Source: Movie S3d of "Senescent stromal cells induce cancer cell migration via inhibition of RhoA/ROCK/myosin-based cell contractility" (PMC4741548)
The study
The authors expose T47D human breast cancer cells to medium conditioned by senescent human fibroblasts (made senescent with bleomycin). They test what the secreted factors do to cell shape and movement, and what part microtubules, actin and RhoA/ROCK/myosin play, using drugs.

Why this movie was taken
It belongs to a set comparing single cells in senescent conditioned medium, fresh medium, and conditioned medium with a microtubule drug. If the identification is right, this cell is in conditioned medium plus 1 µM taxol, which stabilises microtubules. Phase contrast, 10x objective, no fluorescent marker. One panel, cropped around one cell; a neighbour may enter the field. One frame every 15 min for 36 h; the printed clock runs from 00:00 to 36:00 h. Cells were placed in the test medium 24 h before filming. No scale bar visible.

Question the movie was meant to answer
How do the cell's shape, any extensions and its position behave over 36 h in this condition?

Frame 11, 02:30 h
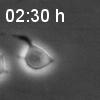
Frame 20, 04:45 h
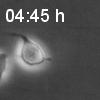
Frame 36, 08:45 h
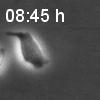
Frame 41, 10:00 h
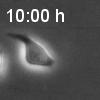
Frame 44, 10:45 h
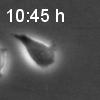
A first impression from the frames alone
The process drains to a stub and refills along the same line, as if a surviving strand kept its path. Seen: the thick process at 01:00 shortens to a stub with a faint strand by 02:30-03:00, and is a longer tapered process again by 04:45 on nearly the same line. The notes record a second cycle at 09:30-10:00, and the opposite foot does the same at 26:30-28:45. Established: cells can leave attached retraction fibres, and re-spreading along such fibres is known in other cells. Inference: a membrane strand, perhaps with a stabilised microtubule core, could store the cell's polarity axis through collapse. That would separate having an arm from the cytoplasm filling it, and could explain persistent arms without travel if this is the taxol condition.

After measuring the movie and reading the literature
Emptied cell arm refills along its old line
In one movie, one breast cancer cell pulled most of the material out of its long arm, kept only a thin thread in place, and over several hours rebuilt a shorter arm along that same line, much as nerve cells and dividing cells are known to regrow along threads they leave attached to the dish.

The decisive tests cannot be run on this movie: cutting the thread, labelling its contents, imaging faster, or filming a second taxol cell. Whether the thread guides anything is therefore untested. What can be counted is one event, in one arm of one cell. Of the three events the first reader named, one holds.

At the start the arm is thick and leaves the field. Within about three hours its depth against local flanks falls from 59 to 5.5, leaving a dark stub at the base. Drift and duplicated frames do not explain this. Along the middle stretch a weak line stays above background in 14 of 15 frames; the exception, frame 12, could be a short break.

Several measurements go against the reader. The arm is not refilled at 04:45: depth is 13 and drops again. Refilling starts near 06:30 and peaks near 08:45 at about two thirds of the original. Before regrowth, the outermost pixels show no reliable strand, yet the tip is back there within half an hour. The second cycle is only tip movement. The opposite foot thins and thickens but swings sideways. The fitted angle varies from 3 to 16 degrees, and the body itself moves about 8 pixels towards the arm. What does agree is position: at four points the arm's mean line stays within 0.8 pixel across the phases.

The likeliest account is ordinary retraction and re-extension along a retraction fibre, perhaps helped by adhesive ground left by the earlier arm. Regrowth along attached neurite remnants is described in the nearest paper opened, respreading along retraction fibres after mitosis in another, and attraction to deposited footprints in a third. Simple geometry remains possible.

None of five other movies shows the same event. Two show a related one: with a ROCK inhibitor the body moves up a thinned tail, and in conditioned medium alone the body overruns a tail and a thin tail is seen there again. One long arm under blebbistatin keeps its course without draining. The related cases lack taxol by file order, so a taxol-stabilised core is not required, though it was not imaged here.

The paper reports that taxol trails were shorter and less dynamic. Its taxol figure and the others I viewed do not show draining and refilling; Figures 4 and 6 were not viewed. What remains is one further example of a known behaviour, of low interest.

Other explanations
1. Adhesive footprint without a continuous strand, about 15% as main cause. For: outer pixels regrew with no reliable strand; footprints attract MDCK cells (PMC8257581). Against: a weak signal remains over x 6-12 and 10x cannot exclude a finer fibre. No test in this movie separates it from the leading account.
2. Geometry alone, about 12%. For: the body shifts only about 8 px in x and 4 px in y between phases f1-33, so an arm from the same base would lie close to its old line. Against: the other foot of the same cell swings 11 px, but at different times and length, so this is a weak control.
3. Taxol-stabilised microtubule core, about 6%. For: microtubule cores in Sen CM tails (Fig 2c-e), thick bundles with taxol (Fig 3a). Against: not imaged here; related re-entry of a tail in 2 movies that by file order lack taxol.
4. Focus or halo artefact, about 2% for the drain (background and drift steady). For the faint strand it remains a limit.

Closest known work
Nearest: PMC3705140 (opened, passages): growth cones collapse and leave attached retraction fibres; its introduction lists re-growth along neurite remnants (retraction fibres) as a fate. Same: drain, attached fibre, regrowth along it. Differs: neurites, minutes, no taxol.
PMC7614879 (opened, passages): retraction fibres as memory of interphase shape guiding respreading of daughter cells. Differs: mitosis.
PMC8257581 (opened, passages): deposited footprints attract MDCK cells back. Differs: whole-cell migration on printed tracks.
PMC7265309 (abstract only): microtubule depolymerisation in protrusions triggers RhoA contractility in dendritic cells.
PMC4741548 (source, opened): tails and taxol shape only, in the parts read.
Left as new: one example in a carcinoma cell, probably with taxol, over about 6 h. No new principle.

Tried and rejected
Fixed-grey darkness undercounts the thin strand near the halo; replaced by local valley depth and then a path-integrated version, which itself fails near the body halo in f34 (x 12-18 at -10.3). Contiguous tip tracing breaks in several drained frames (f14-15, f18, f22, f24-26), so tip values there are not used as lengths. Reader's second cycle and opposite-foot repeat rejected. Angle as proof of a kept axis rejected. Blebbistatin resampled every second frame: no drain found in its long right arm. Searches for taxol-specific strand memory found no match, which is limited to titles and abstracts.

